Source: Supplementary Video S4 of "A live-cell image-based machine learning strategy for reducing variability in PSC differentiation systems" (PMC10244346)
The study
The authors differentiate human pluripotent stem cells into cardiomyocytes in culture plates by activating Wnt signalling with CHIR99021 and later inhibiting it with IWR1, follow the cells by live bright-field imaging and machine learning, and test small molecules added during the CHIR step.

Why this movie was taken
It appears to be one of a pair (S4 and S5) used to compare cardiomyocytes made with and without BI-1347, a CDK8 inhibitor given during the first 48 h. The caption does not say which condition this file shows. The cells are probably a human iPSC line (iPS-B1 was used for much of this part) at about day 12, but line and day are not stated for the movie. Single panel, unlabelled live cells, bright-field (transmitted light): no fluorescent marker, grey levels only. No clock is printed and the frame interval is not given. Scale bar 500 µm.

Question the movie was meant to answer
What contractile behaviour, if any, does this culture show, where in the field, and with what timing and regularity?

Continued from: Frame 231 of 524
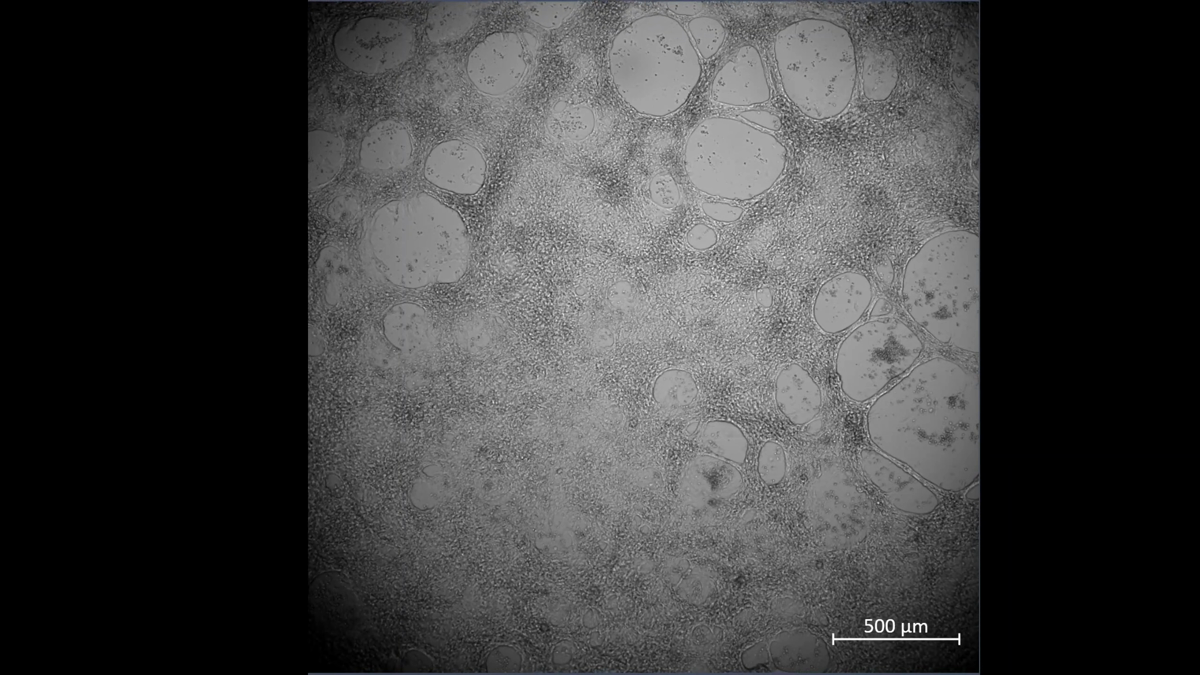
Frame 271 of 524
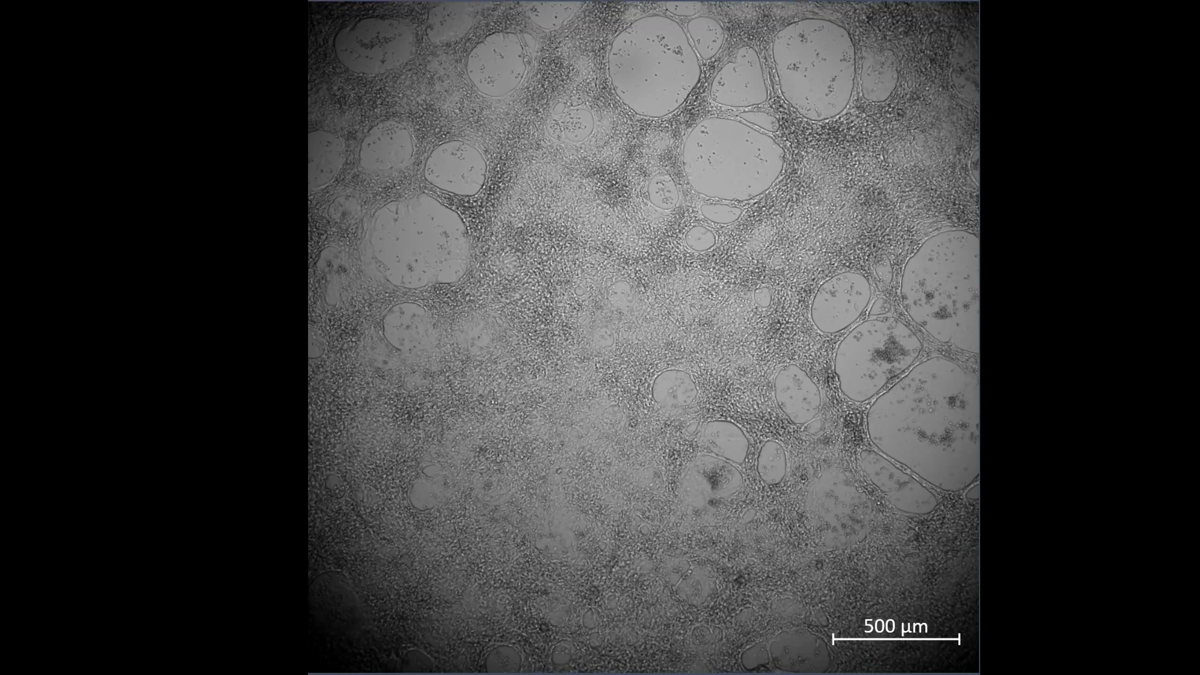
Cardiomyocytes finish relaxing from the fourth twitch, then the sheet rests with no fifth contraction visible. The large upper clearing, its small neighbours and the oval clearing were all 5–10 µm toward the margin at frame 231. The upper tissue is back by about frame 233, the oval clearing a couple of frames later, and all hold their resting outlines from 238 through 271. The late marginward phase therefore ends within seven frames, as expected if a later-contracting patch lets go as pumps and exchangers clear calcium, though this return alone cannot exclude recoil.

The mechanical event, from first movement at 221 to rest by about 236, takes roughly 15 frames of a 64–65-frame cycle, so the tissue spends most of each cycle relaxed. No extra beat appears in the 33 quiet frames, and a twitch of the earlier length would have shown. This again favours a single dominant pacemaker, now probably depolarising slowly. If the rhythm holds, the next pull should come near frame 290.

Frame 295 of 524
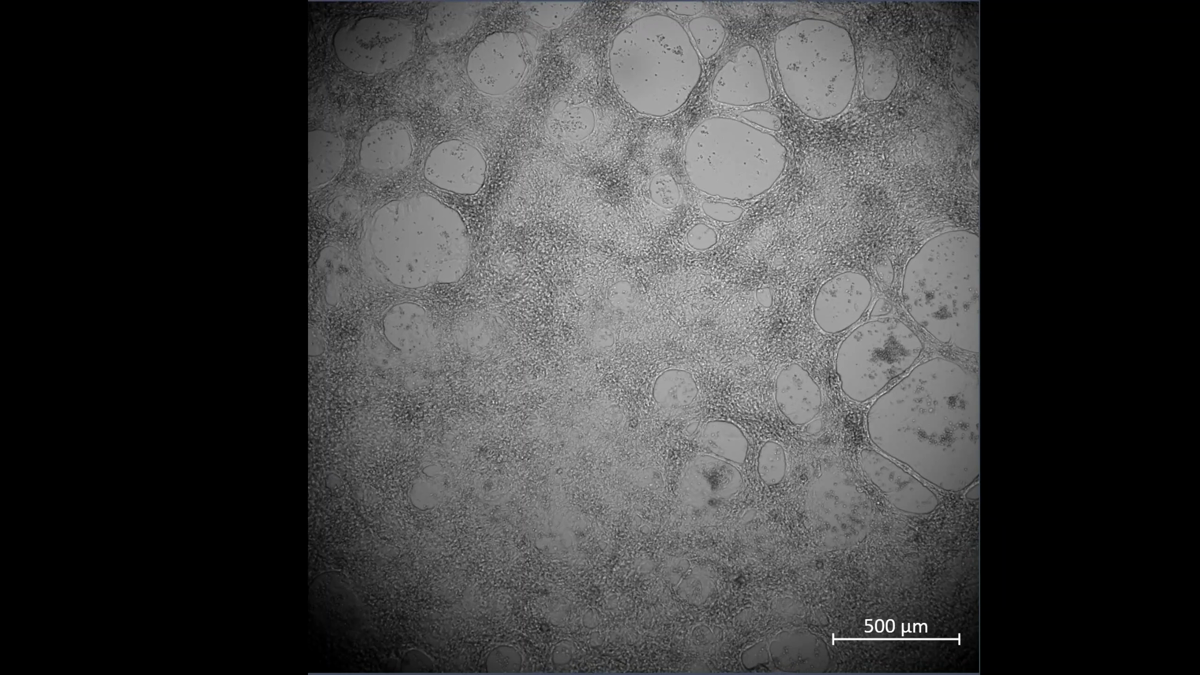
Cardiomyocytes in this sheet most likely contract a fifth time, on schedule. The tissue rests through frame 285, and the far edge moves first at 286. By 287 the large upper clearing and its small neighbours have moved about 7–12 µm toward mid-sheet, while the oval clearing has only begun; at 289 both are near their peak, with the tissue beside the oval clearing displaced nearly 20 µm. The upper tissue leads the oval clearing by about a frame, as in the earlier beats, which suits excitation crossing the sheet toward the marginal cluster.

By 295 both regions lie about 5–10 µm past rest, toward the margin. The same two-way sequence again favours a later-shortening patch near the margin, though recoil or uneven pull between neighbouring cells is not excluded.

Intervals of about 65, 64, 64–65 and 64 frames strengthen the case for one dominant pacemaker. At a guessed 25–30 frames per second, it would fire roughly 23–28 times a minute.

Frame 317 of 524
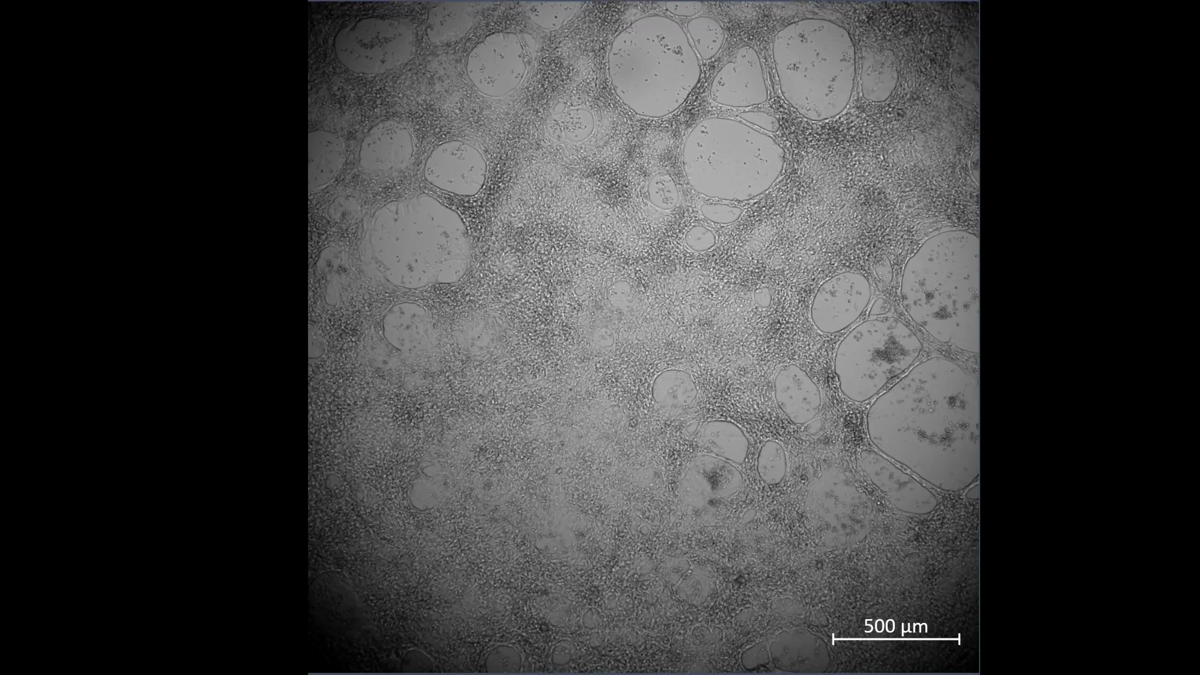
Cardiomyocytes finish relaxing from the fifth twitch, and the sheet then rests with no sixth contraction visible. The large upper clearing and its small neighbours, 5–10 µm past rest toward the margin at frame 295, lose that offset by about 298. The oval clearing follows a frame or so later, and all are settled by about 302 and hold their resting outlines through 317, so there is no sign of an extra beat or lasting stretch. The upper tissue, which led the pull, thus also settles slightly first.

Movement began at 286 and was over by about 299–302, so this event lasted roughly 14–16 frames. That agrees with the earlier beats and gives no sign that relaxation is slowing. Sarcomeres are probably letting go as calcium is pumped back into stores and expelled; the quick marginward return fits a late-contracting patch relaxing, but recoil remains possible.

The pacing cells are probably recharging toward threshold. A steady rhythm predicts the next pull near frame 355.

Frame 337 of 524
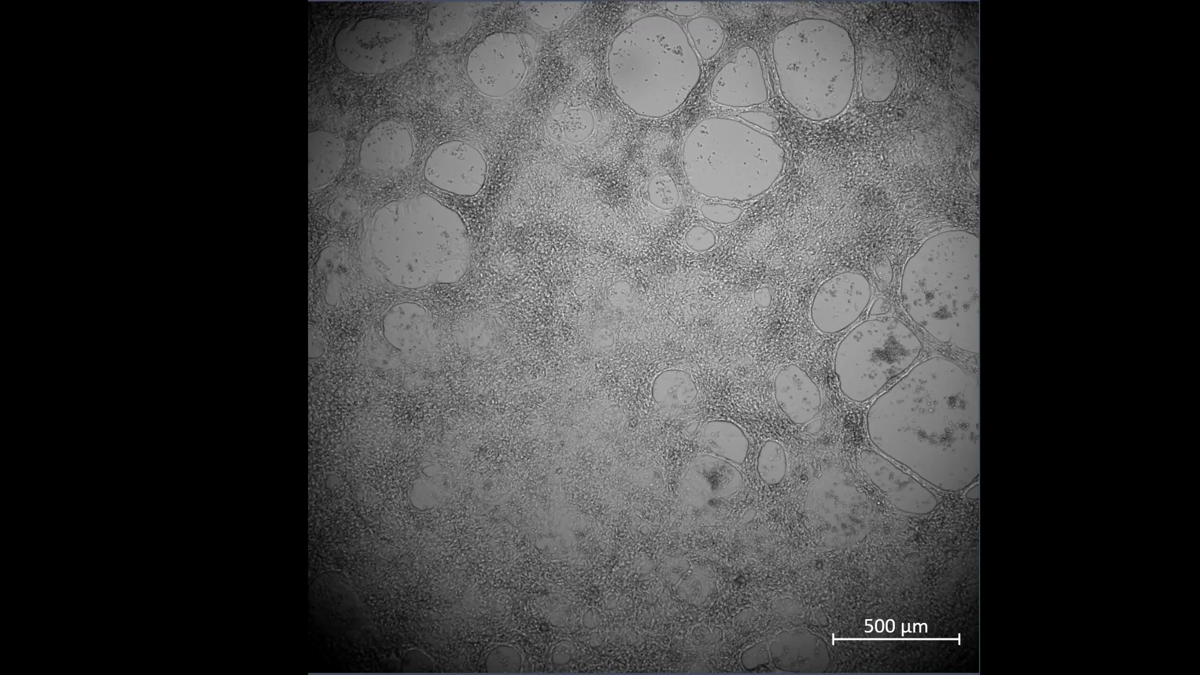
The sheet stays relaxed between beats, with no sixth contraction visible. The large upper clearing, its small neighbours and the oval clearing beside the marginal cluster keep their resting outlines from frame 317 to 337. The granular tissue toward mid-sheet, where the pulling cells probably lie, also shows no local shortening beyond frame-to-frame flicker.

The quiet since the fifth twitch now spans about 35 frames. Views fall every three or four frames, so a twitch as long as the earlier ones would very probably have been caught, though a weak or very brief one might not. The lack of even a small local beat gives mild further support to one dominant pacemaker rather than several patches firing independently. Calcium is probably low and the pacing cells are drifting toward threshold, but bright-field shows neither. This pause fits the established rhythm without testing it; the next pull is still expected near frame 355.

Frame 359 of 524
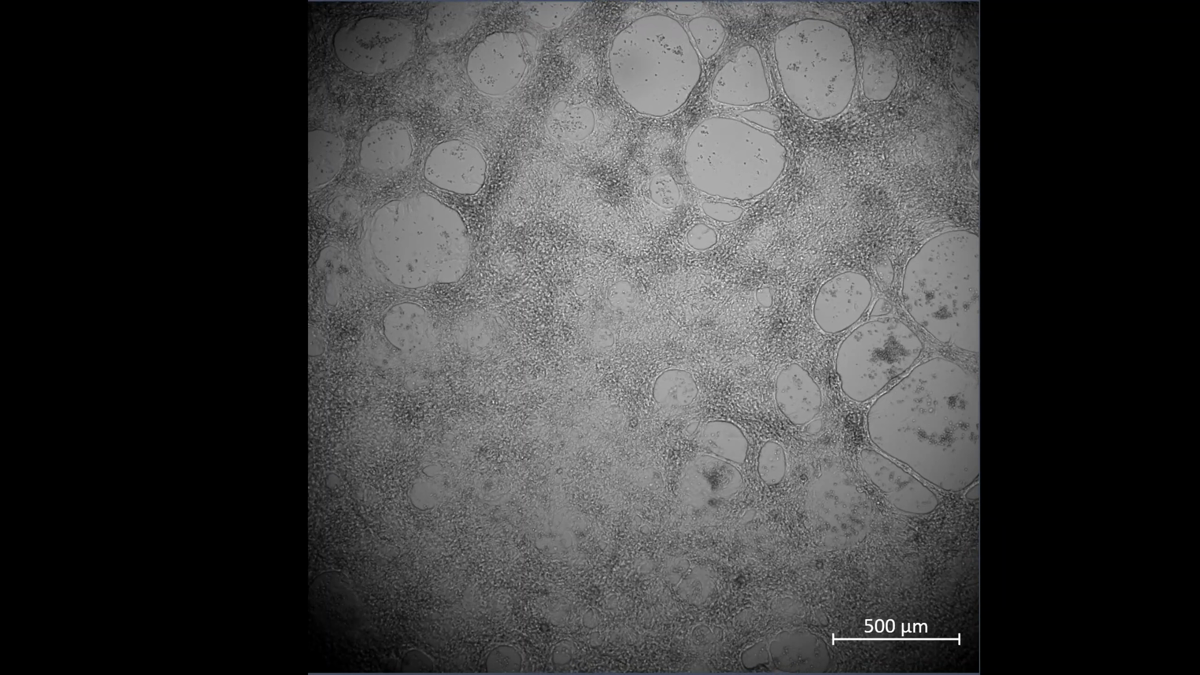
Cardiomyocytes in this sheet most likely contract a sixth time, again on schedule. The far edge stirs first, by about 5 µm at frame 349, then the upper tissue at 350 and the oval clearing at 351. By 352–353 the large upper clearing, its small neighbours and the oval clearing have been drawn roughly 13–19 µm toward mid-sheet.

At 355 the upper tissue has recovered about half its offset, while the oval clearing is still held close to its peak. With the same start order in every beat so far, this supports excitation, and later relaxation, sweeping from the far side through the upper tissue to the marginal cluster. Different local stiffness could also stagger the return.

By 359 both regions lie about 5–10 µm past rest toward the margin. The tissue between mid-sheet and the margin, stretched a few micrometres early in the pull, is now a few micrometres shorter than at rest, so a later-shortening marginal patch still explains this best, with recoil possible.

Six twitches now average about 64 frames apart with no missed or extra beat visible, so one stable, dominant pacemaker is the likeliest driver. It probably lies toward or beyond the far edge, though it remains unseen.

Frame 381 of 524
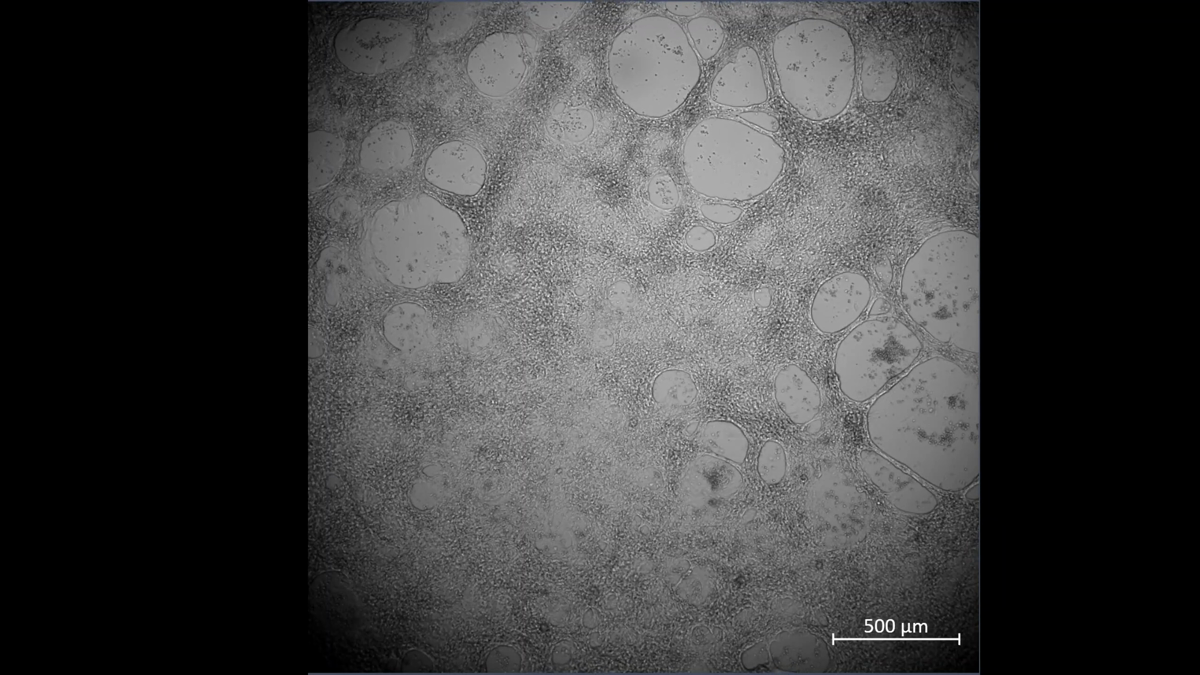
Cardiomyocytes finish relaxing from the sixth twitch, and the sheet then rests with no seventh contraction visible. The large upper clearing and its small neighbours, about 5–10 µm past rest toward the margin at frame 359, are back by about 361–362. The oval clearing still holds its full offset at 360 and is essentially back by 363. All hold their resting outlines from about 366 through 381.

The fifth beat ended in the same order. The upper tissue therefore leads the pull, the swing past rest and the final settling, each by a frame or two. One delay running through every phase is what excitation arriving later at the marginal cluster would produce, although local stiffness and slow passive dragging could add to it.

The beat lasts roughly 14–15 frames, with no sign of slowing relaxation. Calcium is probably low again and the pacing cells are recharging; a steady rhythm predicts the next pull near frame 418.

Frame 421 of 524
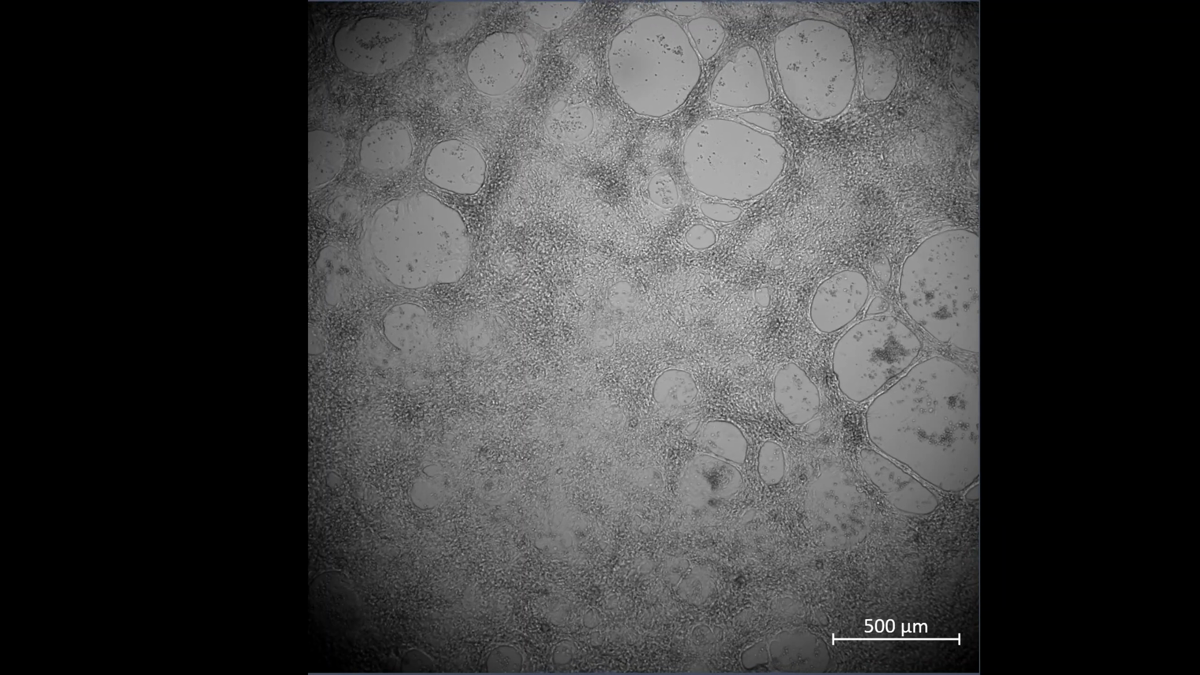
Cardiomyocytes in this sheet most likely contract a seventh time, at the predicted moment. The far edge moves first at frame 413, then the upper and marginal tissue from 415. By 417–418 the upper clearings and the oval clearing are drawn bodily toward mid-sheet by roughly 13–19 µm, as large a pull as in earlier beats.

By 421 the regions differ. The tissue beside the oval clearing is still about 5–7 µm toward mid-sheet, while the upper tissue has come most of the way back and the small clearings under the large upper one have lifted by about 5–7 µm, so the large clearing looks slightly flattened. This is the same stage as frame 355: upper tissue already relaxing while the marginal cluster is still pulled, which suits excitation reaching the margin last.

The interval is again about 64 frames. After roughly 45 quiet frames with no extra twitch seen, one dominant pacemaker reaching threshold at a steady rate remains the best explanation.

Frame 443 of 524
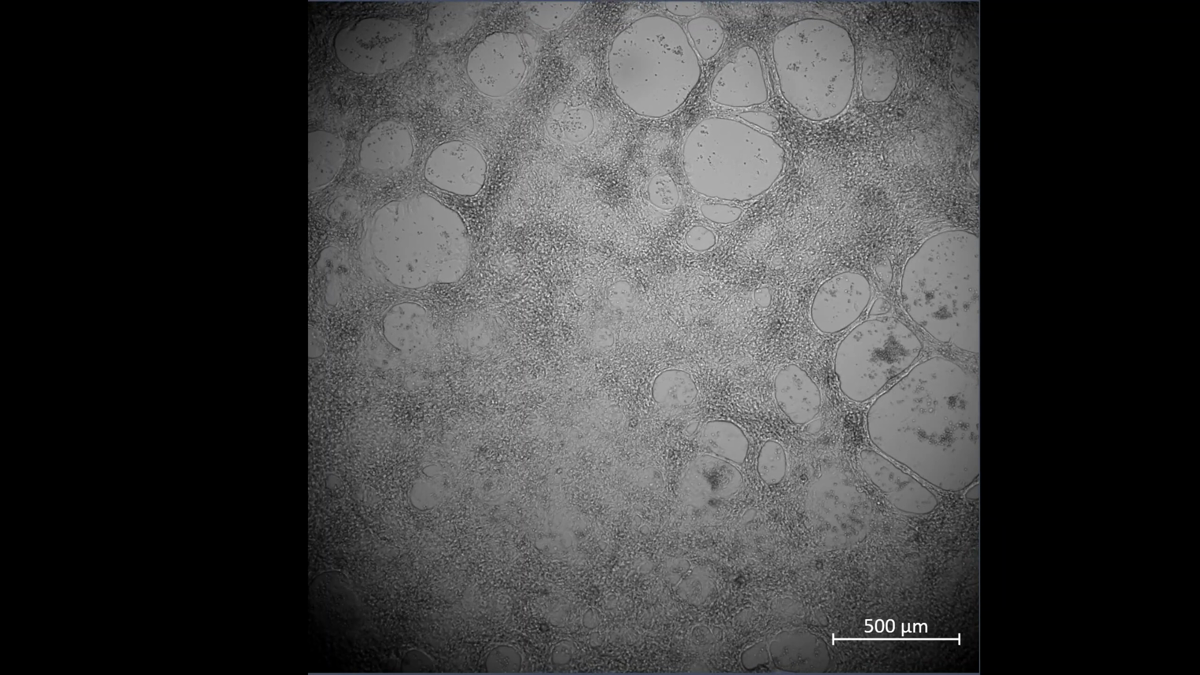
Cardiomyocytes finish relaxing from the seventh twitch, and the sheet then rests with no eighth contraction visible. Tissue beside the oval clearing, still drawn toward mid-sheet at frame 421, swings about 9 µm past rest toward the margin at 423–424. The large upper clearing regains its rounder outline as the small ones beneath it drop back about 5 µm, and is at rest by about 425–426. The oval clearing follows by about 428, and all hold through 443.

The reversal of the flattening shows it was part of the beat, not lasting deformation. The marginward swing is as large as in earlier beats and again comes slightly later at the margin, which favours a late-shortening patch there, with recoil or uneven pull between neighbouring cells still possible.

The beat lasted about 14–15 frames, so relaxation is not slowing. Calcium is probably low again while pacing cells recharge; a steady rhythm predicts the next pull near frame 482.

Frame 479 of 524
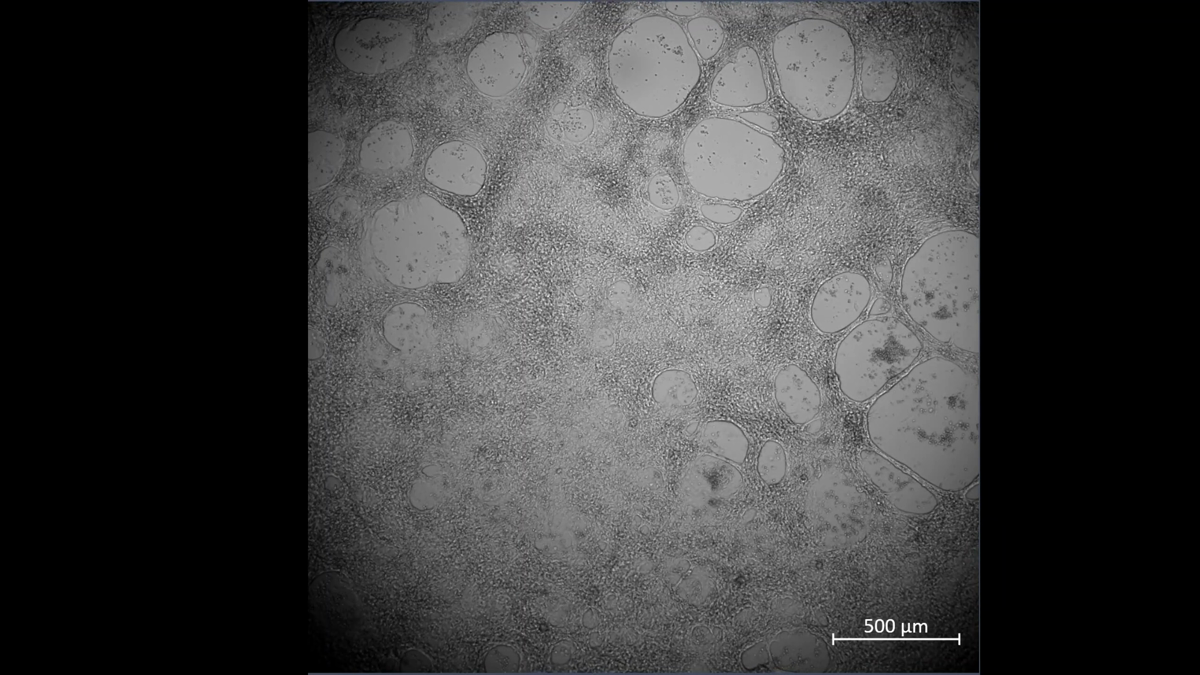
The sheet stays relaxed through almost the whole of this stretch, and the eighth beat is just beginning as it ends. The oval clearing beside the marginal cluster, the large upper clearing and the small ones beneath it keep their resting outlines through frame 479. At 479, however, tissue at the far edge, opposite the marginal cluster, moves by about 6 µm. This small first movement has led each earlier beat by about two frames, so excitation has probably just reached that edge and not yet the rest of the sheet.

The quiet before it lasted about 50 frames, with no early, extra or local beat visible. From the start of the seventh beat at the far edge to this movement is about 65–66 frames, which agrees with the established rhythm. The pacing cells have therefore probably reached threshold on time, while calcium is still low in the cardiomyocytes around the upper and marginal clearings. If so, those should be pulled toward mid-sheet within the next few frames.

